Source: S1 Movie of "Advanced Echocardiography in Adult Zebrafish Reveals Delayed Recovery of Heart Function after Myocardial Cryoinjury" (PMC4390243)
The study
The authors set up a three-plane ultrasound protocol, combined with speckle-tracking, to measure heart function non-invasively in anaesthetised adult zebrafish. They apply it to untreated fish, to fish given drugs acting on beta-adrenergic receptors, and to fish after freezing injury of the ventricle wall.

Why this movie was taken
It is the example of the short-axis view (SAX) in a non-injured heart; the screen label reads "control". The fish is 3-6 months old, wild-type TE or Tg(myl7:GFP) (which one is not stated), lying belly up under 2-phenoxyethanol. This is greyscale B-mode ultrasound (Vevo 2100, label 40 MHz): brightness reports echo strength, with no fluorescent marker. The plane is a transverse section with the transducer angled at 60° from the cranial side; the paper labels ventricle, atrium and gills in this view. Single panel; depth scale at right in mm; the bar below counts recorded frames 1-100. No clock is printed and the frame interval is not given.

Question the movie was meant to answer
What does the ventricle look like in this cross-section, and how do its outline and area change over the heartbeat?

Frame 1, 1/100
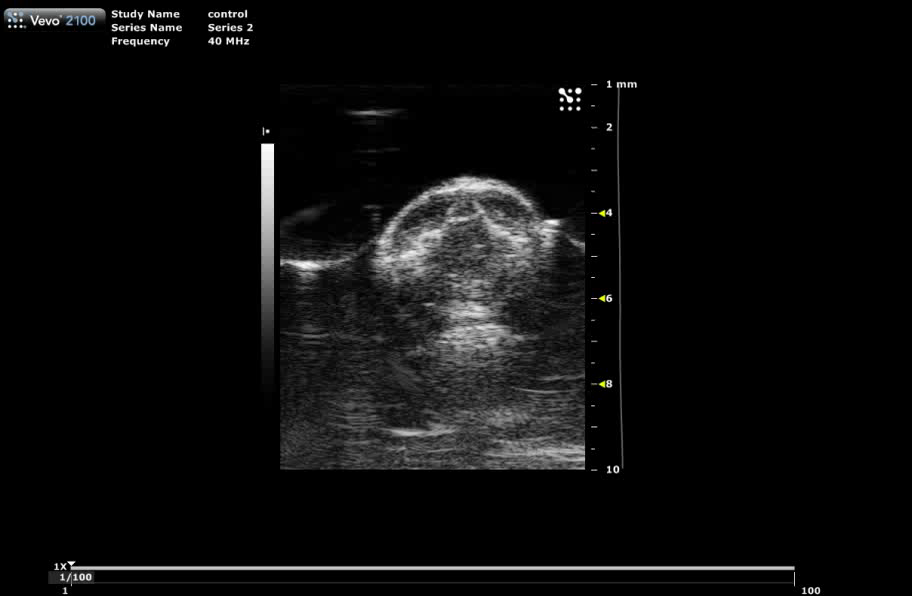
The heart of an anaesthetised adult zebrafish is seen here in cross-section through the chest, belly toward the transducer. A zebrafish heart has one atrium and one ventricle in series: venous blood enters the atrium, which fills the ventricle, and the ventricle ejects through the bulbus arteriosus to the gills. The ventricle has a thin compact outer wall around a spongy mesh of trabeculae, so blood fills both the lumen and the spaces between muscle strands. That mesh scatters ultrasound and probably makes the border between muscle and blood hard to see here.

The ventral body wall forms the strongly reflecting arch. Beneath it, two echo-poor bands, probably chest muscle, flank the midline, and bright tissue interfaces converge like a tent over a darker, speckled region about 4 to 5.5 mm on the depth scale. This region is most likely the ventricle, which normally lies ventral to the atrium. The deeper bright patches, near 6 to 7 mm, cannot be assigned with confidence to atrium, gills or other tissue.

The movie tests how this uninjured ventricle's outline and area change through a beat, a baseline for drug-treated and cryoinjured hearts. One frame cannot show whether the ventricle is filling or contracting; that needs comparison with later frames.

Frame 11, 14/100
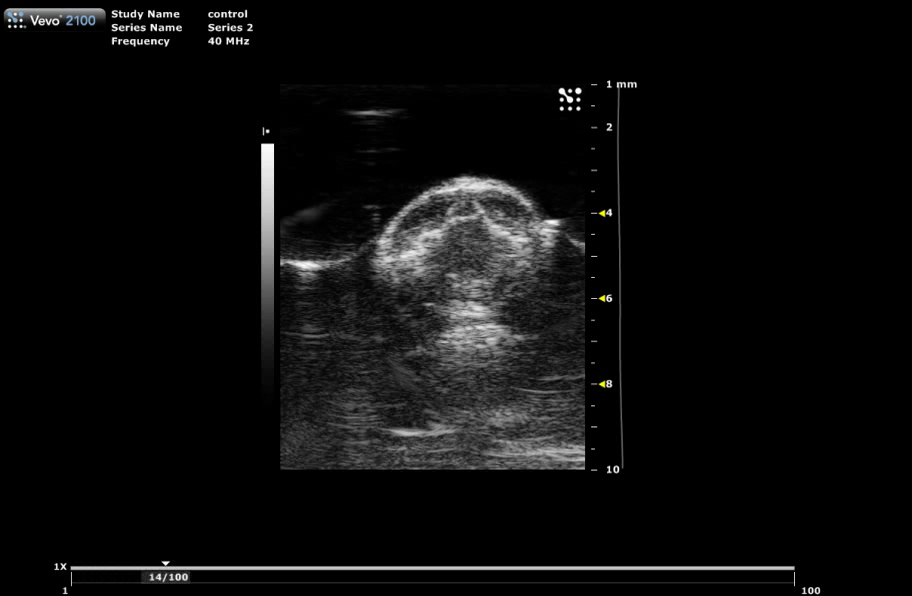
The ventricle probably runs through most of one contraction here, although this view alone does not prove the phase. Between clocks 3 and 5 its ventral border changes from a dimmer, slanting line that meets one limb of the tent into a bright, flat cap, and shifts about 0.04 mm toward the body wall. The cap lasts until clock 13; at clock 14 it dims and starts to slant again. While the cap forms, the brightest echo of the deep margin, near 5.5 mm, fades (about clocks 2 to 6) and returns, and the core darkens briefly.

The body wall and chest muscle stay in place, so neither gill-cover movement nor a shift of the whole fish explains this. Two steady states joined by abrupt switches fit a beating heart and strengthen the identification of the region as ventricle.

Adult zebrafish ventricles fill mainly during atrial contraction (PMC5278526), just before they contract. The brief disturbance is therefore probably the last inflow giving way to muscle shortening, and the cap stage mostly the shortened, ejecting ventricle. The opposite phase remains possible, because the outline is too diffuse to show a loss of area.

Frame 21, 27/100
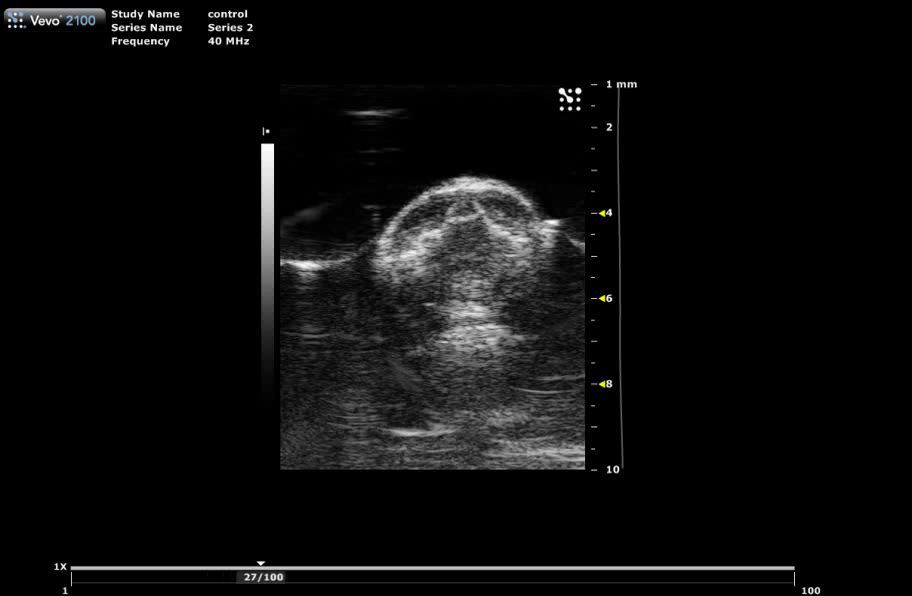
The ventricle probably relaxes and then rests through most of this interval, and may be receiving atrial blood near its end. After clock 14 its ventral border completes the return to a dimmer, slanting line and keeps that form to clock 27. No new flat cap appears, so no further contraction has clearly begun. Scattered echoes near 5 mm, inside the dark region, become somewhat stronger from about clock 21, while the bright echo at its deep margin, near 5.5 mm, fades at clocks 25 to 27. The chest wall stays still, so these changes come from beneath it.

The long, nearly unchanging stage fits a relaxed ventricle between beats. The deep echo also faded at clocks 2 to 6, around the change of border shape, so its loss here probably marks the approach of the next beat. A pulse of atrial blood could spread the trabeculae and displace that deep wall. The heart sliding through the plane could look the same, and the outline is too vague to show a gain in area.

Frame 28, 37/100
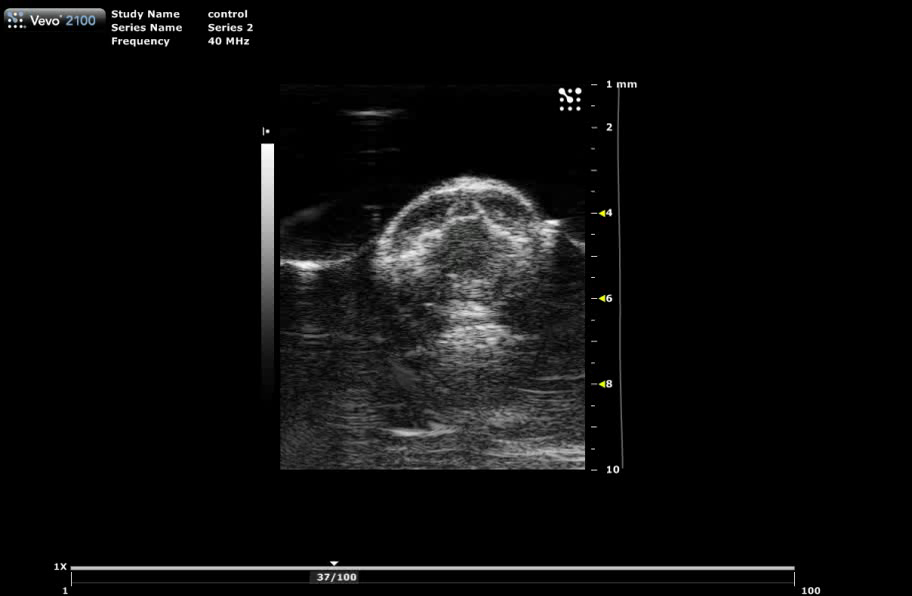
The ventricle probably contracts again early in this interval and is relaxing by its end. Between clocks 27 and 29 its ventral border flattens into a bright cap, which persists to clock 35; by clock 37 the border has dimmed and is slanting once more. The deep echo near 5.5 mm, lost at clock 27, is back by about clock 31, and the core is darkest as the cap forms. The chest wall and outer limbs of the tent stay still.

This repeats the sequence of clocks 3 to 14 in the same order, with the cap returning about 24 recorded frames after its first appearance. Such a repeat favours a heartbeat over slow drift of the fish. The cap lasts only about 7 to 9 frames and the slanting state longer, as expected if a short contraction is followed by a longer relaxed period.

The darker core may mean that shortening muscle squeezes echo-producing blood from between the strands, but brightness alone cannot prove this, since nucleated fish red cells and muscle both scatter high-frequency ultrasound. Rhythmic motion through the plane remains possible.

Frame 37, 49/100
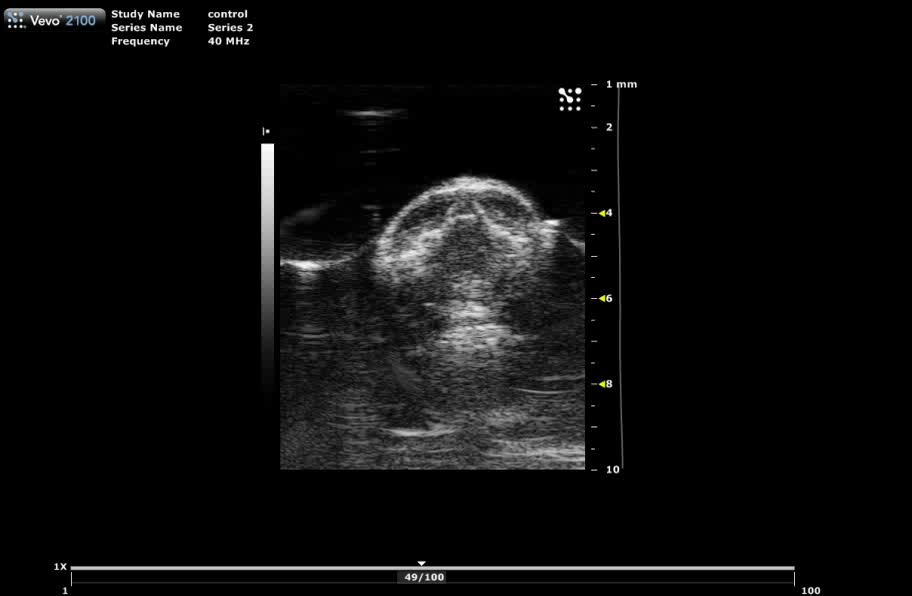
The ventricle probably stays relaxed for most of this interval and starts another beat between clocks 47 and 49. Until clock 47 its ventral border remains a dimmer, slanting line. A small bright echo near one flank, at about 4.8 mm, strengthens between clocks 41 and 46 and drifts slightly ventrally, perhaps a wall strand moving as the ventricle slowly fills; it is gone at clock 47. The deep echo near 5.5 mm fades at about clocks 46 to 49, and by clock 49 the ventral border has flattened into the bright cap again.

Caps have now formed by clocks 5, 29 and 49, so one beat takes about 22 recorded frames on average. The sequence of fading deep echo and then cap is the same each time. It fits a final pulse of atrial blood followed by shortening muscle, but the valve and bulbus are not identifiable, so neither inflow nor ejection is seen directly. The body wall holds still, and the width of the section hardly changes at the cap, so through-plane motion could contribute.

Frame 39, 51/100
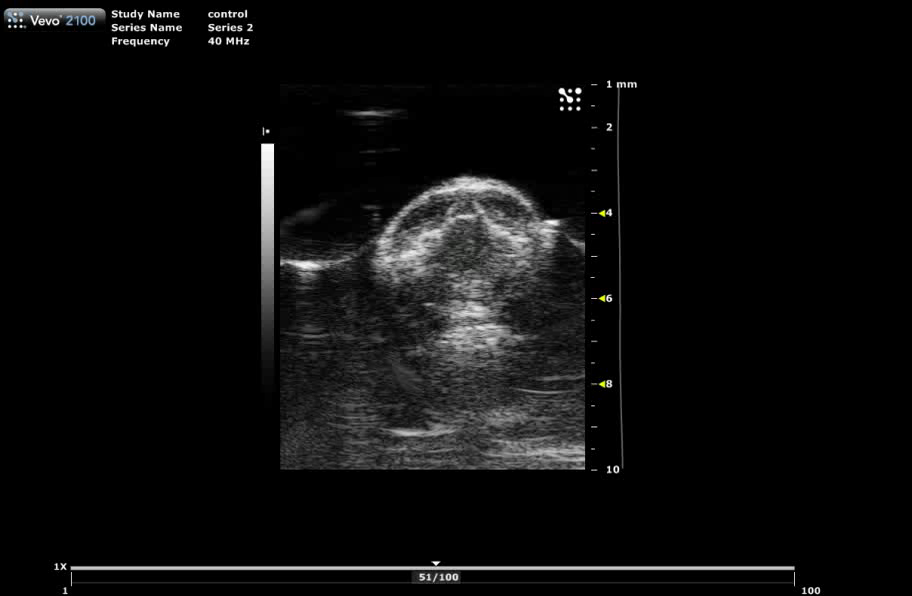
The ventricle probably passes from the end of filling into contraction here. Its ventral border remains the bright, flat cap that formed by clock 49, and the deep echo near 5.5 mm starts to return, as it did early in the cap stages that began by clocks 5 and 29. Those stages lasted about 7 to 9 frames, so at clock 51 the ventricle should still be early in this one, not at its smallest.

Neither the width of the dark section nor the average brightness of its core changes clearly over these two frames. Muscle may be building tension or starting to shorten without yet moving the flanks visibly, or the last atrial blood may still be entering. The echoes cannot separate these, and a measured area is needed.

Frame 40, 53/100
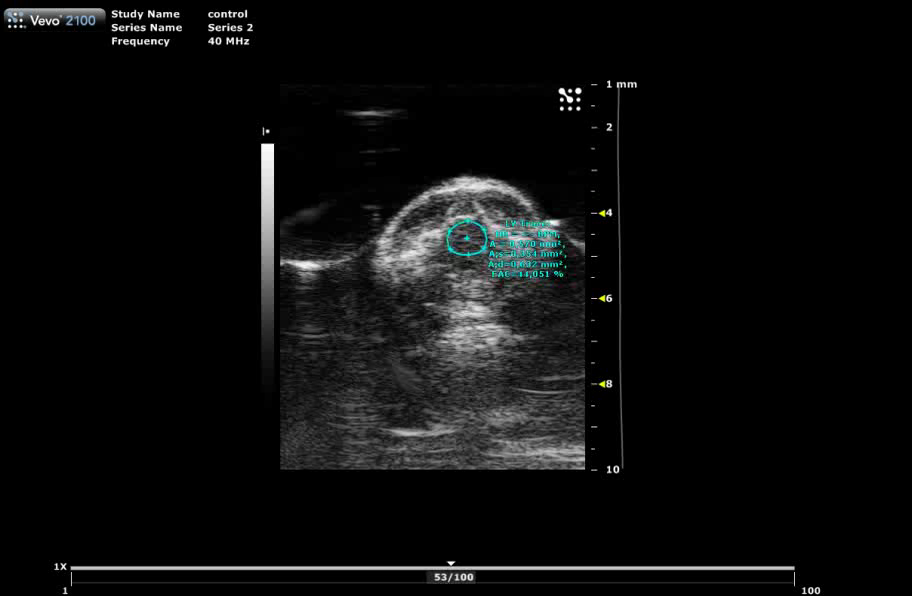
The ventricle is at an intermediate size here, nearer its filled than its contracted state, according to the authors' outline that now appears. Its traced section is about 0.9 mm wide and spans roughly 4.2 to 5.0 mm in depth. The blurred readout appears to give a current area of 0.570 mm², against 0.354 in systole and 0.632 in diastole.

This supports the ventricular identification, although the trace ends short of the dark region's deep edge at 5.3 to 5.5 mm. It also puts a nearly full ventricle in the cap stage, about 4 frames after the cap formed, as expected if muscle shortening is in its early part. One traced area cannot by itself tell filling from emptying, and the surrounding tissue changes little.

The listed fractional area change, about 44%, means the section loses nearly half its area as its muscle shortens. That is not ejection fraction, which concerns volume, and motion through the plane could bias it.

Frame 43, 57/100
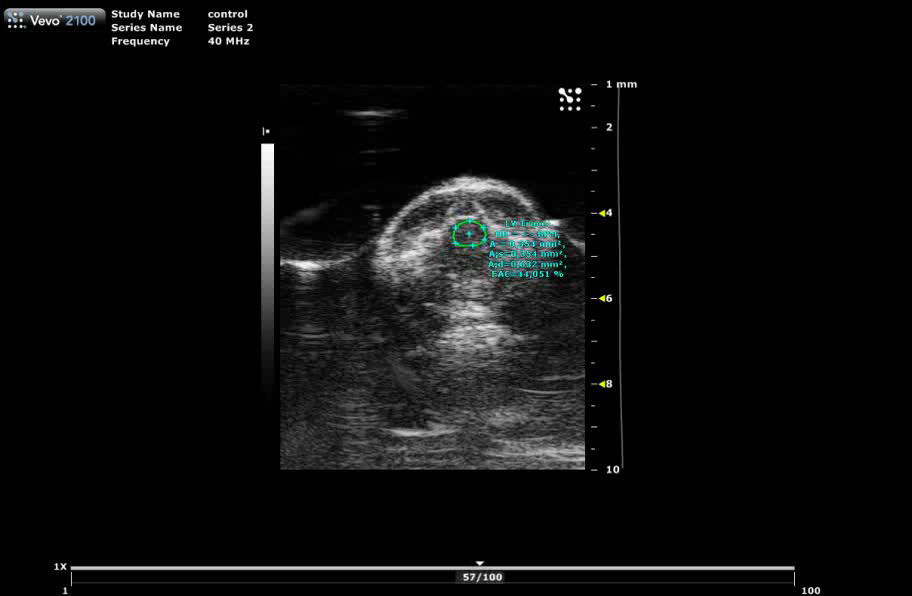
The ventricle is contracting through this interval and reaches end-systole, by the authors' trace. The readout falls from 0.570 to 0.354 mm², the listed systolic value, so clock 53 caught it emptying, soon after its fullest point. Contracting compact wall and trabeculae probably squeeze blood from the spaces between them and out toward the bulbus, though no outflow is visible. The section narrows from about 0.9 to 0.77 mm. Its deep border rises from about 5.0 to 4.8 mm while its ventral border barely moves, so most of the depth change is on the deep side.

The bright ventral cap stays in place throughout, which ties the cap stage to contraction and supports that reading of the earlier caps. Losing about 0.05 to 0.06 mm² per recorded frame, the section would have had its diastolic area near clock 52, so the traced contraction takes roughly 5 frames, about a quarter of a 22-frame beat. The even pace may not be physiological, because such steps could be interpolated between hand-drawn borders; the end areas are safer than the time course.

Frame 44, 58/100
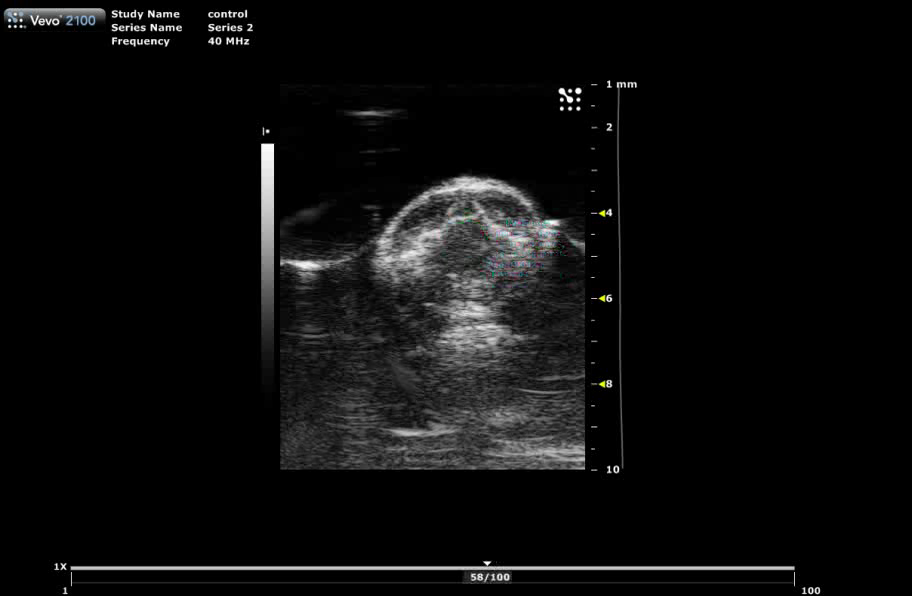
The ventricle probably ends its contraction and begins to relax over this single frame. Its bright, flat ventral cap dims at clock 58 and starts to slant toward one limb of the tent, as it did at clocks 14 and 37. Here that switch comes one frame after the authors' systolic area, so the loss of the cap probably marks the turn from shortening to relaxation. The authors' trace has gone, so no area confirms it, and faint overlay residue obscures the tissue beside the heart.

With the trace removed, the echo-poor region beneath the ventral border, near 4.1 mm, continues to about 5.3 mm, well beyond the 4.8 mm deep edge of the systolic trace. The bright tissue deeper down has hardly moved, so this greater extent need not mean sudden refilling. The trace may follow only an inner part of the section, leaving spongy wall outside it, or the dark region may include neighbouring tissue such as the atrium.

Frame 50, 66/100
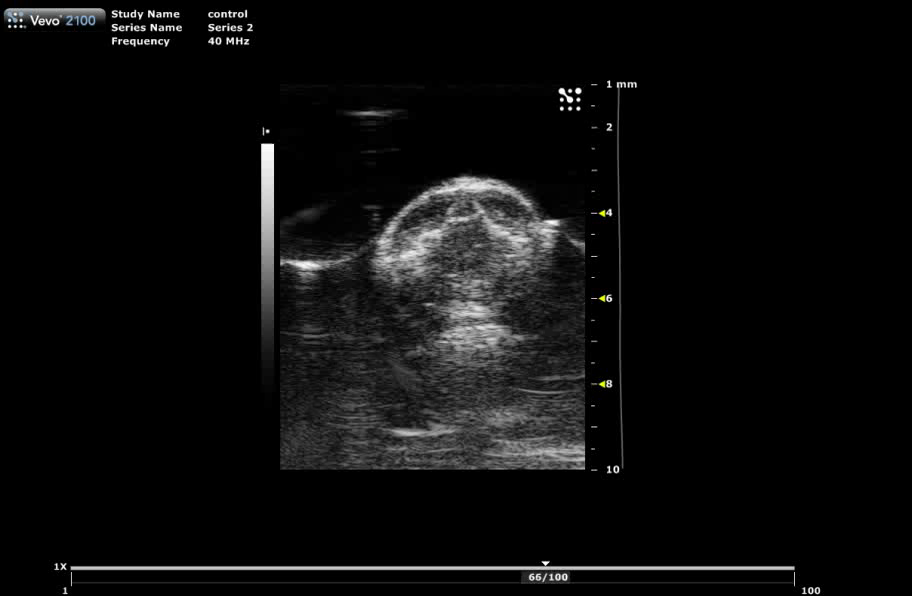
The ventricle is probably relaxed and refilling slowly through this interval, though without the authors' trace there is no area to confirm it. Its ventral border finishes slanting by about clock 59 and then keeps that dimmer, sloping form near 4.1 mm to clock 66, while the body wall holds still. The deep echo near 5.5 mm also stays steady. The dark section does not clearly widen; it looks better defined at clocks 65 to 66, but a refresh of the compressed video at clock 65 also cleared residue from one flank, so that change is not evidence of filling.

A small bright echo near one flank, at about 4.8 mm, is present at times, as it was before the previous beat. It could be a muscle strand or wall interface exposed as the trabeculae spread.

This quiet stage matches clocks 15 to 25 and 38 to 45. It fits relaxed muscle admitting little blood before the next atrial contraction. The deep bright tissue near 6 to 7 mm barely moves, so it gives no sign of the atrium emptying.

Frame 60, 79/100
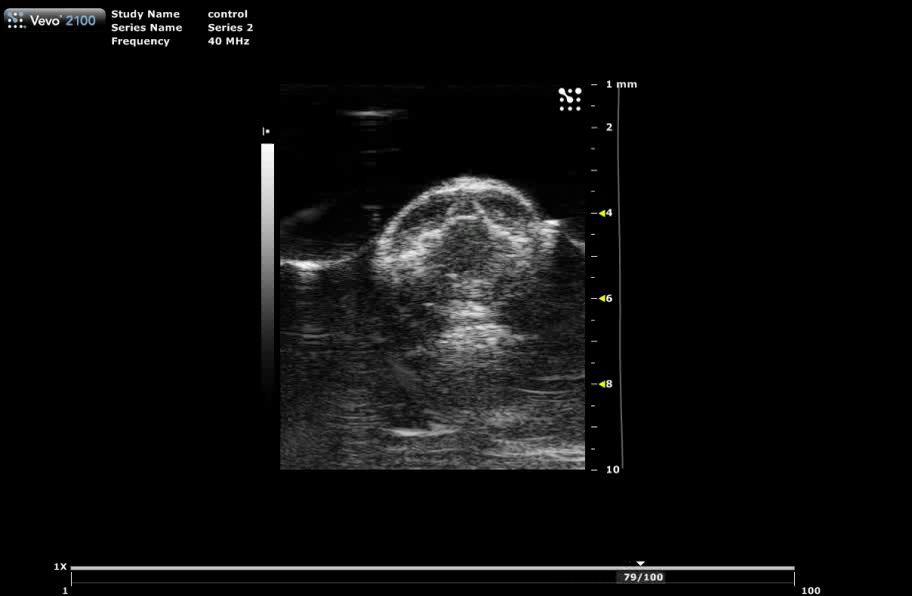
The ventricle probably receives its last filling around clocks 69 to 70, then contracts and is near end-systole by clock 79. Until clock 70 its ventral border is the dimmer, slanting line of the relaxed stage. At clocks 69 to 70 the deep echo near 5.5 mm fades, and by clock 71 the border has become a bright, flat cap, set back from the tent's peak, with a slightly darker core. The cap then lasts to clock 79, while the deep echo returns by about clock 73.

The cap follows the one at clock 49 by 22 frames, which supports a regular beat. One beat on, clock 79 matches clock 57, which the authors traced as systole. Shortening muscle is probably expelling echo-producing blood from between the trabeculae, which could account for the darker core at the start. A pulse of atrial blood just before contraction could account for the brief loss of the deep echo. The dark section does not clearly shrink by its echoes alone and its deep edge stays unclear, so border shape and beat timing carry this reading.

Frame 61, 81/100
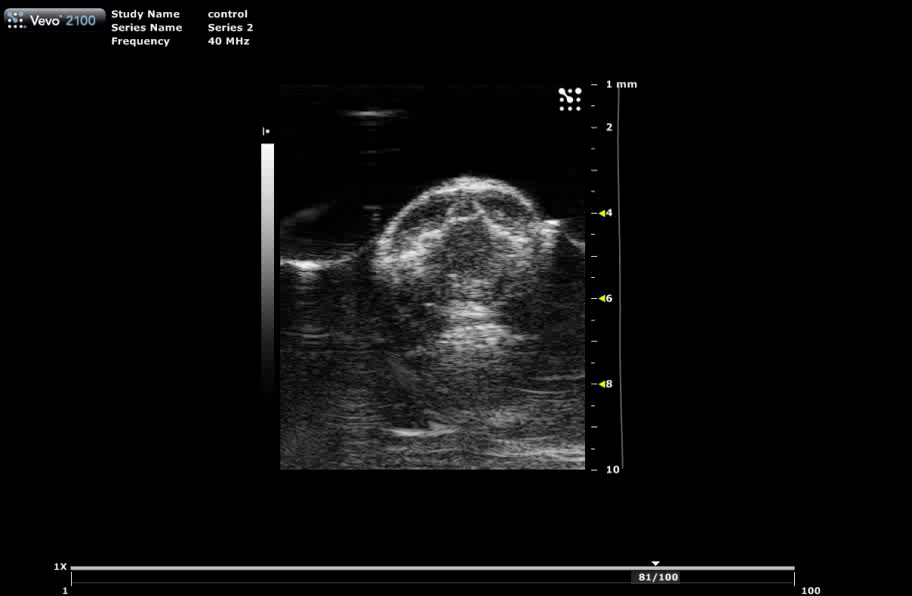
The ventricle probably finishes contracting and starts to relax here. Its bright, flat ventral cap near 4.1 mm, present since clock 71, is lost by clock 81: the border dims and slopes, with one end meeting the adjoining limb of the tent. The same switch ended the cap at clocks 14, 37 and 58, each time after roughly 7 to 9 frames, and at clock 58 it came just after the authors' systolic area. That recurrence makes chance variation in speckle unlikely, even though the video's texture is also refreshed at clock 81.

The dark section keeps nearly the same width beneath the tent, its deep edge stays indistinct near 5.4 mm, and the bright tissue at 6 to 7 mm holds its place. Relaxing muscle may therefore be changing the tilt or tension of the wall before much blood returns between the trabeculae, or the heart may twist slightly as it relaxes. With a 22-frame beat this moment matches clock 59. Without a trace here, the area is unmeasured.

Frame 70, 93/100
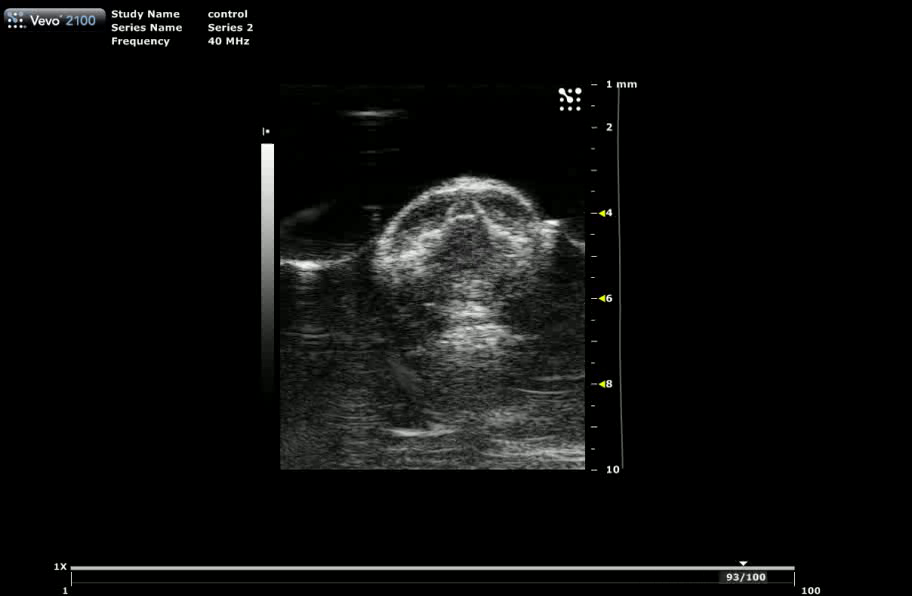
The ventricle probably stays relaxed until about clock 89, takes its last filling around clocks 90 to 91, and has started a new beat by clock 93. Through clock 91 its ventral border near 4.1 mm is the dimmer, slanting line. A bright echo near one flank, at about 4.8 mm, appears by clock 83, strengthens to clock 89 and vanishes at clock 90. It is probably a strand or wall interface that moves into the beam as the relaxed trabeculae spread, then out again as the heart shifts. From clock 90 the deep echo near 5.5 mm fades, and by clock 93 the border is a sharp, flat, bright cap over a darker core.

The cap returns 22 frames after clock 71, and the flank echo was also strongest just before the beat that began by clock 49, so the order of events repeats. One beat earlier, clock 93 matches clock 71; two beats earlier it matches clock 49, just before the traced emptying. The ventricle should therefore be near full and beginning to contract. The still body wall argues against movement of the whole fish, but the area is unmeasured.

